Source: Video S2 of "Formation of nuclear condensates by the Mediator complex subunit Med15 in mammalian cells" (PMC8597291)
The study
The authors image Med15, a tail-module subunit of the Mediator transcription coactivator complex, in fixed and living human and mouse cells. They examine how it is distributed in the nucleus, how it behaves over time, and which parts of the protein and which perturbations affect this.

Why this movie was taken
It is part of the live-cell description of Med15 dynamics. A human T24 bladder cancer cell was transfected with GFP-Med15 (green; shows where the tagged Med15 is). The caption does not say whether the Med15 is human or mouse; a related supplementary figure suggests human. No drug treatment is stated. Single panel, one nucleus, one colour. Live imaging in the paper used a Nikon wide-field microscope with a 60x oil objective at 37 °C. One frame every 10 s; the printed clock (mm:ss) runs from 00:00 to 24:50. No scale bar is visible.

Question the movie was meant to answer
How does the GFP-Med15 signal in the nucleus of a living cell behave over several minutes, and does its pattern change or stay the same?

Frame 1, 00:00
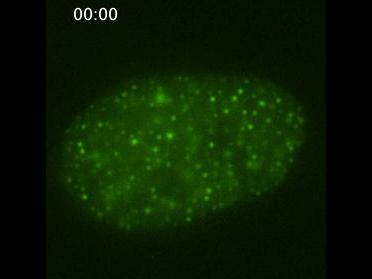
Mediator carries signals from DNA-bound transcription factors to RNA polymerase II, and Med15, in its tail module, is one of the subunits those activators grip. Human Med15 has a long glutamine-rich, largely disordered stretch, and in other work such regions help coactivators gather into clusters or condensates through many weak contacts. Molecules in such clusters can exchange with a dissolved pool within seconds even while the cluster itself lasts, so the movie asks whether Med15's pattern in a living T24 nucleus holds, moves or remodels over about 25 minutes.

At the start GFP-Med15 is nuclear, with almost nothing in the surrounding cytoplasm, and it is split between a dispersed nucleoplasmic pool and many dozens of small, round foci. The foci are spread through the nucleus out to its edge, and they differ in brightness, partly because wide-field imaging blurs those above or below focus. One larger, irregular accumulation may be a cluster of foci or an out-of-focus body. Dimmer areas with few foci are probably nucleoli, where RNA polymerase I works. The smooth oval outline indicates an interphase nucleus. GFP alone cannot show whether the foci contain whole Mediator, sit on active genes, or reflect overexpression of the tagged protein.

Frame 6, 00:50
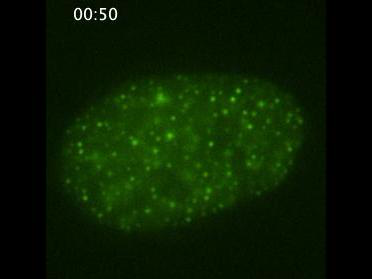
GFP-Med15 foci hold together and hold their places over these 50 s. Most of the bright foci can be matched one to one, including close pairs that stay paired, and each shifts by only about its own width or less relative to its neighbours. A body this small drifting freely in nucleoplasm would be expected to wander much further and scramble the pattern. The foci are therefore probably tethered to chromatin or caged by it, and their small jiggle resembles the local, constrained motion of chromatin seen in other work.

No fusion or splitting of foci is clear. Some faint foci sharpen or fade, but a small move through the focal plane would do the same, so this is not evidence of assembly or dissolution. The larger irregular accumulation also persists in place, and the presumed nucleoli stay poor in Med15. A lasting focus can still be swapping molecules with the dispersed pool; these frames cannot tell, because exchange at steady state leaves brightness unchanged.

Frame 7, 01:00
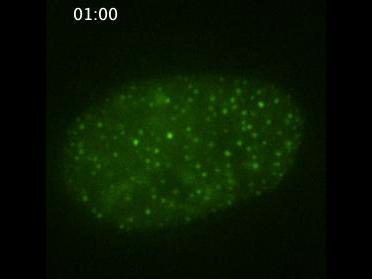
The nucleus is most likely presenting a slightly different depth, rather than GFP-Med15 suddenly reorganising. Within 10 s, after 50 s of near stability, foci fade or vanish and others appear all across the nucleus. At the same time, the bright central focus tightens and loses its halo, while the irregular accumulation spreads into a haze with a small focus at its edge. Mixed gains, losses, sharpening and blurring in one step fit a vertical shift of nucleus or focal plane better than coordinated assembly and dissolution. The whole field also dims at once, the nucleus by about a sixth and its surroundings too, which redistribution of Med15 would not do; the imaging itself probably changed here. Some real turnover could be hidden within the step.

Several landmark foci, including the central one and its bright neighbour, barely move sideways, and the nuclear outline holds. This still favours tethering or caging by chromatin, with foci distributed through the nuclear depth. The new foci therefore cannot be counted as newly formed; a return of the earlier pattern would strengthen the focus explanation.

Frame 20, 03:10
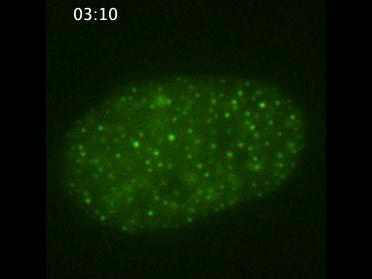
The GFP-Med15 foci keep their arrangement while the nucleus carries them along as a unit. Over 130 s most bright foci can still be matched one to one, and they share a small drift. Foci at one end of the nucleus move slightly farther than those at the other, as the nucleus also turned by about half a degree. Shared motion suggests nuclear or cell movement, or partly stage drift, rather than foci travelling independently, and it fits anchoring or caging by chromatin.

The pattern from before 01:00 has not fully returned. The new one has persisted, so that abrupt change was a single step rather than the start of continuing turnover, which still favours a lasting change in depth.

Locally, a tight trio of foci is later resolved as two. Fusion, dissolution or a small move out of focus could each explain this. The irregular accumulation persists. The dispersed pool brightens by about 15%, most of it by 01:50, but this only restores what the whole field lost at 01:00, so it does not show foci releasing Med15. Molecular exchange remains unresolved.

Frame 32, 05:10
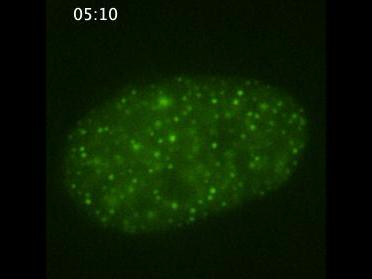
The GFP-Med15 nucleus probably drifts through the focal plane again, more gradually this time, while its foci stay anchored. Over these 120 s a bright focus near one end swells into a dim haze and another near the centre of that half fades. Meanwhile, foci beside a presumed nucleolus sharpen, and that Med15-poor region becomes better defined. The largest part of this change falls between 03:50 and 04:10, with slower change on either side. Broadening with dimming is what defocus predicts, although local dissolution or assembly could contribute.

The irregular accumulation becomes tighter and brighter, and the central focus slightly broader, partly reversing their changes at 01:00. This strengthens the focus explanation, and the earlier reading of a lasting, single-step depth change needs revising. Recruitment of Med15 into the accumulation is possible but not separable here.

Many foci, including the central one, still keep their relative positions, so tethering or caging by chromatin remains likely, and none clearly fuses.

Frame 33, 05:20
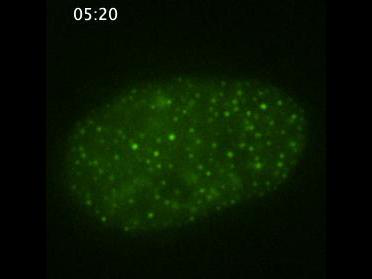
GFP-Med15 foci probably persisted while out of focus, and the nucleus is now being imaged at a different depth again. Within 10 s the bright focus near one end, which had swollen into a haze by 05:10, is compact and bright again in the same place, and one near the centre of that half is also sharp again. Dissolving and then rebuilding at the same sites would be a less simple explanation. Meanwhile, the close pair beside the presumed nucleolus blurs.

The irregular accumulation again becomes a haze with a small focus at its edge, and the central focus tightens, as at 01:00. This return is the test set earlier and weakens the idea that the accumulation was recruiting Med15. The whole nucleus also dims by about a sixth, as it did at 01:00. So sudden a step, after slow drift and with the same dimming, suggests refocusing, making nuclear motion a less likely cause at 01:00 too.

The outline and landmark foci barely shift sideways, consistent with anchoring to or caging by chromatin. Some individual turnover could still be hidden.

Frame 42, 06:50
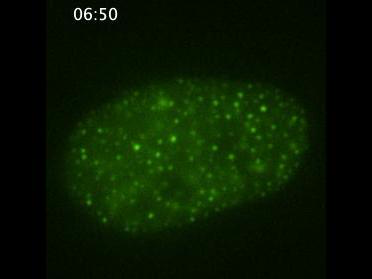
The nucleus is probably drifting slowly through the focal plane again while its GFP-Med15 foci stay anchored. Over these 90 s a bright focus near one end, apparently the one that recovered at 05:20, gradually loosens into a haze, leaving a small neighbour distinct. Several foci elsewhere in that half sharpen, the irregular accumulation tightens and the central focus broadens slightly. This roughly repeats the slow drift before 05:20, so a shared change in depth explains it better than Med15 leaving some foci and joining others, though local turnover could add to it.

Most foci still match one to one, with no clear fusion or splitting. They share a small sideways drift, slightly larger at one end of the nucleus than at the other, which a turn of about half a degree in the plane would produce. Chromatin-tethered or caged foci would be carried along with it in this way, and no deformation of the nucleus needs to be assumed.

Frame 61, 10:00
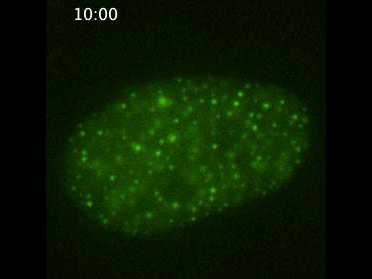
The nucleus probably keeps drifting slowly through the focal plane while carrying its GFP-Med15 foci as an anchored set. Over these 190 s there is no abrupt step. The central focus and a bright neighbour gradually broaden, and another focus deeper in the nucleus fades to a faint haze. Meanwhile the irregular accumulation tightens and brightens, and foci around the edge of a presumed nucleolus sharpen. This continues the trend seen before 06:50, so depth explains it better than Med15 moving between foci, though the focus that faded could have partly dissolved.

Foci at the two ends of the nucleus shift slightly in opposite directions, so the nucleus has probably turned by about one degree in the plane, as suspected at 03:10. Most foci keep their neighbours, and none clearly fuses or splits. Foci tethered to or caged by chromatin would turn with it in this way. The matched foci thus last for minutes at least, but their molecular exchange remains hidden.

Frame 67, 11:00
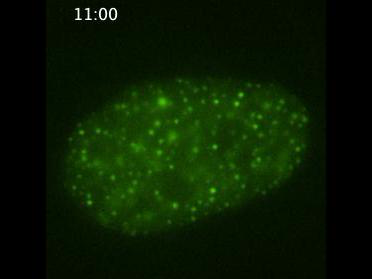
The GFP-Med15 foci probably stay anchored while the nucleus continues its slow drift through the focal plane, now somewhat faster. Over these 60 s, without an abrupt step, the central focus and its bright neighbour loosen into hazes, as does a bright focus near one end. The irregular accumulation becomes more compact and brighter, and two foci between it and the central focus sharpen. Another focus, beyond the central one, emerges where there was already a faint haze, so it was probably present but out of focus. Opposite changes at fixed sites fit a depth shift better than Med15 moving between foci, though partial dissolution of the fading ones cannot be excluded.

A second rounded, Med15-poor area near the opposite end also becomes clearer, with foci around it; it may be another nucleolus coming into view. Many landmark foci and close pairs keep their places, with no clear fusion or splitting, so tethering to or caging by chromatin remains the likely explanation.

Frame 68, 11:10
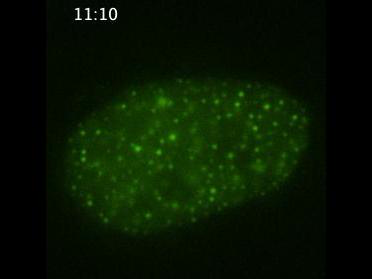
The GFP-Med15 foci that had loosened into hazes probably never dissolved: within 10 s the central focus, its bright neighbour and the one near the end of the nucleus are all compact again at their old sites. Over the same step, the foci that had sharpened by 11:00 are lost or fade, including the two between the accumulation and the central focus and the one beyond it. The close pair beside the presumed nucleolus blurs, and the irregular accumulation spreads into a haze with a small focus at its edge.

This is the third such step, after 01:00 and 05:20, and each reverses a slow drift. Refocusing is therefore the likely cause, and the possible dissolution raised at 11:00 is now less likely for these foci. Their return about six minutes after 05:20, with hardly any sideways shift among landmarks, suggests that individual foci last many minutes, tethered to or caged by chromatin. Molecular exchange and turnover of fainter foci remain unresolved.

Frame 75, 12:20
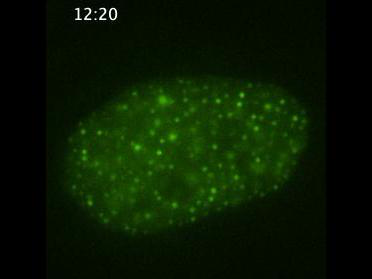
The GFP-Med15 foci stay anchored while the nucleus begins another slow drift through the focal plane, the fourth round of the same cycle. Over these 70 s the irregular accumulation tightens and brightens, the central focus broadens slightly, and a bright focus near the rim loosens. Between the accumulation and the central focus, the two foci lost at 11:10 start to re-emerge at their old sites. Most of the change comes after 11:40, when a focus in the opposite half fades to a haze by 12:00 while several nearby sharpen.

The reappearance of the same foci in the same places makes long-lived, intermittently out-of-focus bodies likelier than repeated dissolution and assembly, though the fading focus could have lost some Med15.

Foci along one long side shift slightly more than those along the other, probably because the nucleus turned by less than a degree. None fuses or splits, but one bright focus and its dimmer partner by the rim near one end are now only about 1.2 focus widths apart, against 1.5 at 10:00, so neighbours can still move relative to each other. The dispersed pool recovers the brightness lost in the step at 11:10, as after earlier refocusing, so molecular exchange stays hidden.

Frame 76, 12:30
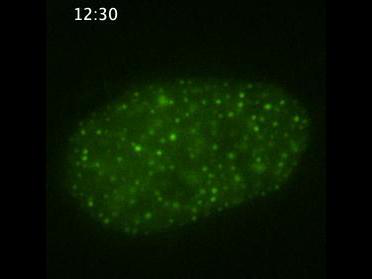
The GFP-Med15 foci most likely persist through another change of imaging depth, the fourth abrupt step after 01:00, 05:20 and 11:10. Within 10 s the central focus and its bright neighbour tighten, as does a bright focus near the rim in the opposite half. The irregular accumulation loosens and dims, and a small focus at its edge becomes distinct. Of the two foci that had been re-emerging between it and the central focus, one is lost and the other dims, while a focus beside the presumed nucleolus blurs.

The step comes only 80 s after the last, against four to six minutes between the earlier ones. That irregular timing suits refocusing better than a regular nuclear cycle of Med15 assembly and dissolution.

A hazy body in the opposite half stays diffuse; if it is the focus that faded by 12:00, partial loss of Med15 there remains possible. Landmark foci shift by about their own width or less, consistent with tethering or caging by chromatin.

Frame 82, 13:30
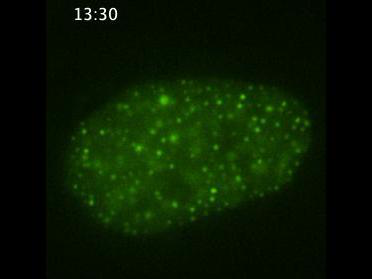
The nucleus probably resumes its slow drift through the focal plane, carrying an anchored set of GFP-Med15 foci. Over these 60 s, with no abrupt step, the irregular accumulation gradually becomes round and bright, hiding the small focus at its edge, while the central focus and its bright neighbour loosen. The two foci between the accumulation and the central focus re-emerge at their old sites, so the one lost at 12:30 had probably only left focus.

One of the close pair beside the presumed nucleolus brightens more than its partner. Depth explains this too, though local gain of Med15 there is possible. A focus in the opposite half fades, and the hazy body nearby stays diffuse, so their fate remains open.

Foci along the two long sides shift slightly in opposite directions, fitting a turn of the nucleus by rather more than half a degree. Their neighbours are largely preserved, with no clear fusion or splitting, as expected for foci tethered to or caged by chromatin; the close pair by the rim near one end also remains two bodies.

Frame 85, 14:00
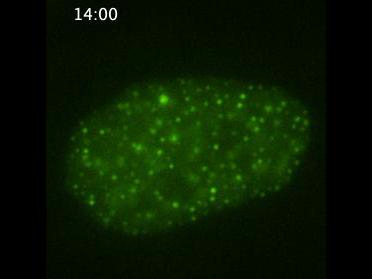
The GFP-Med15 foci remain an anchored set while the nucleus probably keeps drifting slowly through depth, continuing the trend before 13:30. Over these 30 s, with no abrupt step, the irregular accumulation becomes somewhat tighter and brighter, and one of the two foci between it and the central focus sharpens. A faint focus also emerges from haze beyond the central one. In the opposite half, one bright focus dims and loosens and others nearby soften. Such mixed changes at fixed sites fit depth better than Med15 moving between foci, though small local gains or losses remain possible.

The hazy body in the opposite half begins to show a small compact core beside its sharper neighbour. This hints that it may have been an out-of-focus focus rather than one dissolving, but the change is too slight to settle its fate.

Landmark foci and close pairs shift by less than their own width, with no clear fusion or splitting, so tethering to or caging by chromatin still fits.

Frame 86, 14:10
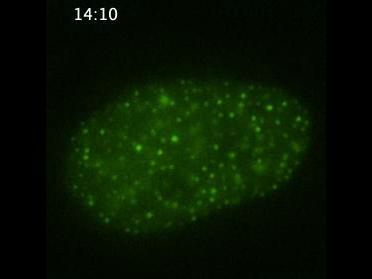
The GFP-Med15 foci probably persist through a fifth abrupt change of imaging depth, 100 s after the step at 12:30. Within 10 s the central focus and its bright neighbour tighten again at their old sites, while the irregular accumulation falls back from a bright, round body to a dim haze with a small focus at its edge. Of the two foci between the accumulation and the central focus, one is lost and the other dims. The brightening of the accumulation up to 14:00 was therefore probably not lasting Med15 recruitment.

In the opposite half, a loose body near the rim becomes a compact, bright focus, as expected if it had been out of focus rather than dissolving. Another hazy body nearby stays diffuse, so its fate remains open. Two foci become distinct beside a presumed nucleolus, but they cannot be counted as newly formed.

Landmark foci barely shift sideways, and none clearly fuses or splits, still consistent with tethering to or caging by chromatin.

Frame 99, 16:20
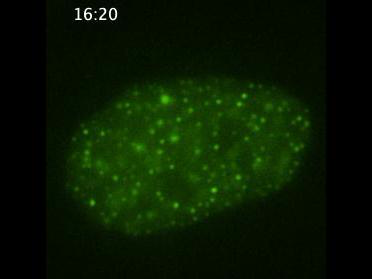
Two GFP-Med15 foci most likely fuse. Close to the rim near one end, a bright focus and its dimmer partner are still two bodies, about one focus width apart, at 15:10. They draw together, form one elongated body by 15:30–15:40, and are a single brighter, nearly round focus from 15:50. Its total signal is close to that of the two together, rather than that of the brighter one alone, so the partner probably joined it instead of dissolving or leaving focus. Merging and then rounding within about a minute suggests a body whose molecules can rearrange, as in a liquid-like condensate, although one wide-field plane cannot exclude one focus settling above the other. In simulations of nucleoli, the chromatin network hinders droplets from merging (PMC8613291); a similar restraint may explain why this pair stayed separate for so long.

Most other foci stay anchored while the nucleus drifts slowly through the focal plane for a sixth time, with no abrupt step. The irregular accumulation becomes round and bright again and hides the small focus at its edge, the central focus and its bright neighbour loosen, and the two foci between them return at their old sites. In the opposite half, the bright focus near the rim fades to a haze while an elongated haze becomes a compact focus. Depth explains these opposite changes better than exchange of Med15 between distant foci. Other close pairs do not clearly merge, and landmark foci still fit tethering to or caging by chromatin.

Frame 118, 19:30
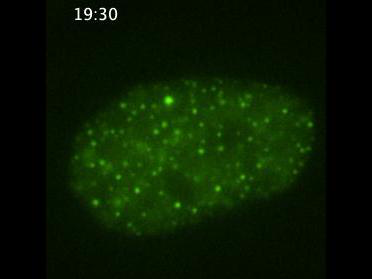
The nucleus probably continues the slow drift through depth that began after 14:10, and its GFP-Med15 foci stay anchored. The focus that formed by merging near the rim stays one round body throughout these 190 s, with no sign of its two parents separating again. Elsewhere, with no abrupt step, the central focus loosens mainly before 17:20 and becomes an irregular haze with a small focus at its edge, while its bright neighbour nearly disappears. The accumulation keeps condensing into a bright, round, sharp-edged body, and the two foci between them sharpen in place.

The central focus thus now looks much as the accumulation did after each refocusing. This favours the accumulation being one large, compact Med15 body usually seen out of focus, rather than an irregular cluster, although modest recruitment could add to its brightness. Another focus, toward the opposite half, also sharpens by 18:00 as one close by dims; depth or local turnover could explain that.

After about 18:00 nearly all foci shift together by a similar amount, as expected if the nucleus or stage moves and chromatin tethers or cages them. No further fusion or splitting is clear.

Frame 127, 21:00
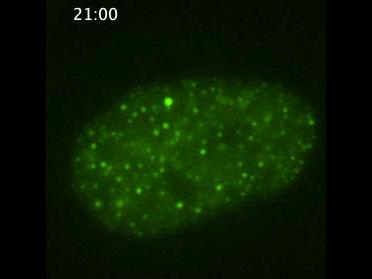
The nucleus probably turns slightly while its slow drift through depth continues, carrying the GFP-Med15 foci as one set. Over these 90 s foci at the two ends shift in opposite directions, and those along one long side move more than those along the other. Both comparisons give a turn of about one degree, so rotation in the plane accounts for most of the motion. Foci tethered to or caged by chromatin would turn this way.

With no abrupt step, the accumulation becomes still brighter and sharper-edged, mainly between 20:00 and 20:20, further supporting one large, compact Med15 body. The haze where the central focus was thins, leaving several small foci. These could be neighbours coming into focus, though breakup of the central focus cannot be excluded. In the opposite half one focus fades and a cluster near the rim blurs, while others sharpen near the presumed nucleolus. Such mixed changes suit depth, but some Med15 exchange or recruitment could be hidden. No fusion is clear.

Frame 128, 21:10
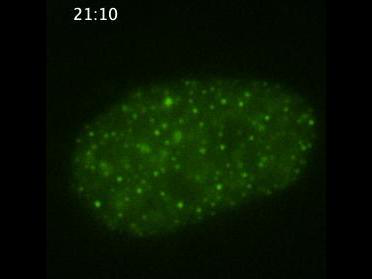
The GFP-Med15 foci probably persist through a sixth abrupt change of imaging depth, seven minutes after the step at 14:10. The focus that formed by merging near one end, hazy by 21:00, is again a single compact, round body, not two. Regaining sharpness without its parents reappearing supports a true fusion. Within the same 10 s the large accumulation dims and its edge softens, a bright focus beside a presumed nucleolus spreads into a haze, and one of the two foci below the accumulation fades. In the opposite half, several hazes become compact foci at the same sites.

Where the central focus had thinned into several small foci by 21:00, one oval body reappears, and a second diffuse body returns close by, probably its bright neighbour. This makes the breakup considered at 21:00 less likely. Both stay loose and the accumulation stays fairly compact, unlike after earlier steps. The whole pattern, including the accumulation's brightness, best matches that at about 17:50, so refocusing probably recovered the earlier depth only partly, and no loss of Med15 from them needs to be assumed.

Landmark foci hardly move sideways and none newly fuses, consistent with tethering to or caging by chromatin.

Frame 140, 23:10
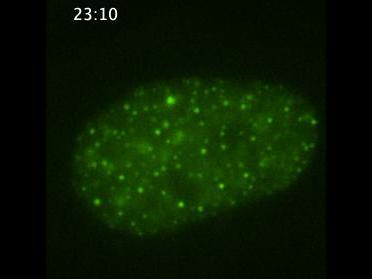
The nucleus probably resumes its slow drift through depth for a seventh time, with its GFP-Med15 foci still anchored. Over these 120 s, with no abrupt step, the accumulation becomes rounder and brighter, mainly by 22:30. The central focus loosens from an oval body into a patchy haze, and its bright neighbour spreads until it is barely distinct. The focus beside the central one, toward the middle of the nucleus, sharpens, and a hazy body near one end resolves a compact focus at its edge. The same sequence followed earlier refocusing, so depth explains it better than Med15 leaving some bodies for others, although modest exchange between them would be hidden.

Foci at the two ends shift in opposite directions on top of a small shared drift, so the nucleus has probably turned by rather more than half a degree. Most keep their neighbours, the merged focus stays single, and no further fusion or splitting is clear, as expected if chromatin tethers or cages most of them. The dispersed pool regains the brightness lost at 21:10, as after earlier refocusing, so it shows no net loss.

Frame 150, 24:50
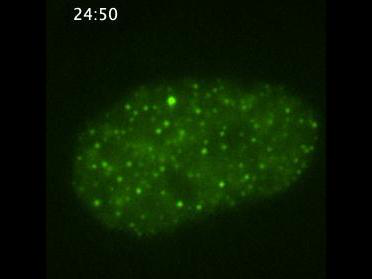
The GFP-Med15 foci remain an anchored set to the end, while the nucleus probably keeps drifting through depth without another abrupt step. Over these 100 s the central focus thins further, leaving a small focus in its haze, and its bright neighbour spreads into a faint patch. Several foci near one end sharpen, while others in the opposite half blur. The focus formed by merging is still one round body, about nine minutes after it formed.

The accumulation brightens, and in the last frame its middle is a few per cent dimmer than its rim. Med15 may form a shell around a Med15-poor core, but a dip this small, in a body near the display's ceiling and clear in only one frame, can come from slight defocus or compression.

Foci along the two long sides shift in opposite directions, fitting a turn of about half a degree, and none newly fuses or splits. Many landmark foci have kept their arrangement for many minutes, probably tethered to or caged by chromatin. Most apparent comings and goings track depth, the merger being the clear exception; molecular exchange would need photobleaching to measure.

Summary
GFP-Med15 stays in the interphase nucleus throughout, divided between a dispersed pool and many dozens of small foci; presumed nucleoli remain poor in it. In other work, Med15's glutamine-rich, disordered region supports clustering through weak contacts, and Mediator links transcription factors to RNA polymerase II. GFP alone does not show whether these foci contain whole Mediator or act in transcription.

Most foci hold their places, but two near the rim at one end most likely fuse. They move from about 1.5 focus widths apart at 10:00 to one width at 15:10, form an elongated body by 15:30–15:40 and become one nearly round focus from 15:50. It carries roughly the signal of both and stays single to 24:50.

Elsewhere many foci slowly blur or sharpen, then change abruptly at 01:00, 05:20, 11:10, 12:30, 14:10 and 21:10, when the whole nucleus also dims by about a sixth before recovering. Because foci return at their old sites, the likely cause is slow drift through depth interrupted by refocusing. Landmark foci keep their neighbours while the nucleus shifts and turns slightly, so chromatin probably tethers or cages them. The large accumulation brightens and the central focus loosens late in the movie, but in views at similar depth (14:10 and 09:00; 21:10 and 17:50) the accumulation is about equally bright, so depth explains most of this.

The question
Med15's overall pattern, foci plus a dispersed pool, stays much the same for nearly 25 minutes, while individual foci can still meet and merge. The frames at 00:00–00:50 show short-term stability; 05:20, 11:10 and 14:10 show apparently lost foci returning in place; 15:10–16:20 shows the merger, and 21:10 shows the product still single after refocusing. By 24:50 the visible set differs noticeably, though landmarks remain.

The movie cannot say whether fainter foci form or dissolve, because a single wide-field plane confuses that with depth changes. Nor can it show molecular exchange, since a stable focus may still be swapping Med15 with the dispersed pool.

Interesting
1. The fused focus rounds up within about a minute of contact, which suggests a liquid-like body whose molecules rearrange. Confidence is fairly high that two foci became one and moderate for liquid-like behaviour, because one focus could lie above the other. Stacks through depth, photobleaching of half a focus and many scored encounters would test this.

2. Other close pairs do not visibly merge: one at the same end is still two at 15:20, and the pair beside the presumed nucleolus is separate at 16:20. Chromatin between foci may hold most pairs apart; in simulations of nucleoli the chromatin network hinders droplets from merging (PMC8613291). Confidence is low for the cause. Tracking foci with labelled chromatin in 3D would test it.

3. Several foci lie along the borders of presumed nucleoli. Med15 may gather on particular chromatin there, or simply be excluded from the interior. Confidence is low, because nucleoli are unlabelled and foci are numerous. A nucleolar marker, comparison with randomised positions, and labelling of nascent RNA would test enrichment and activity.

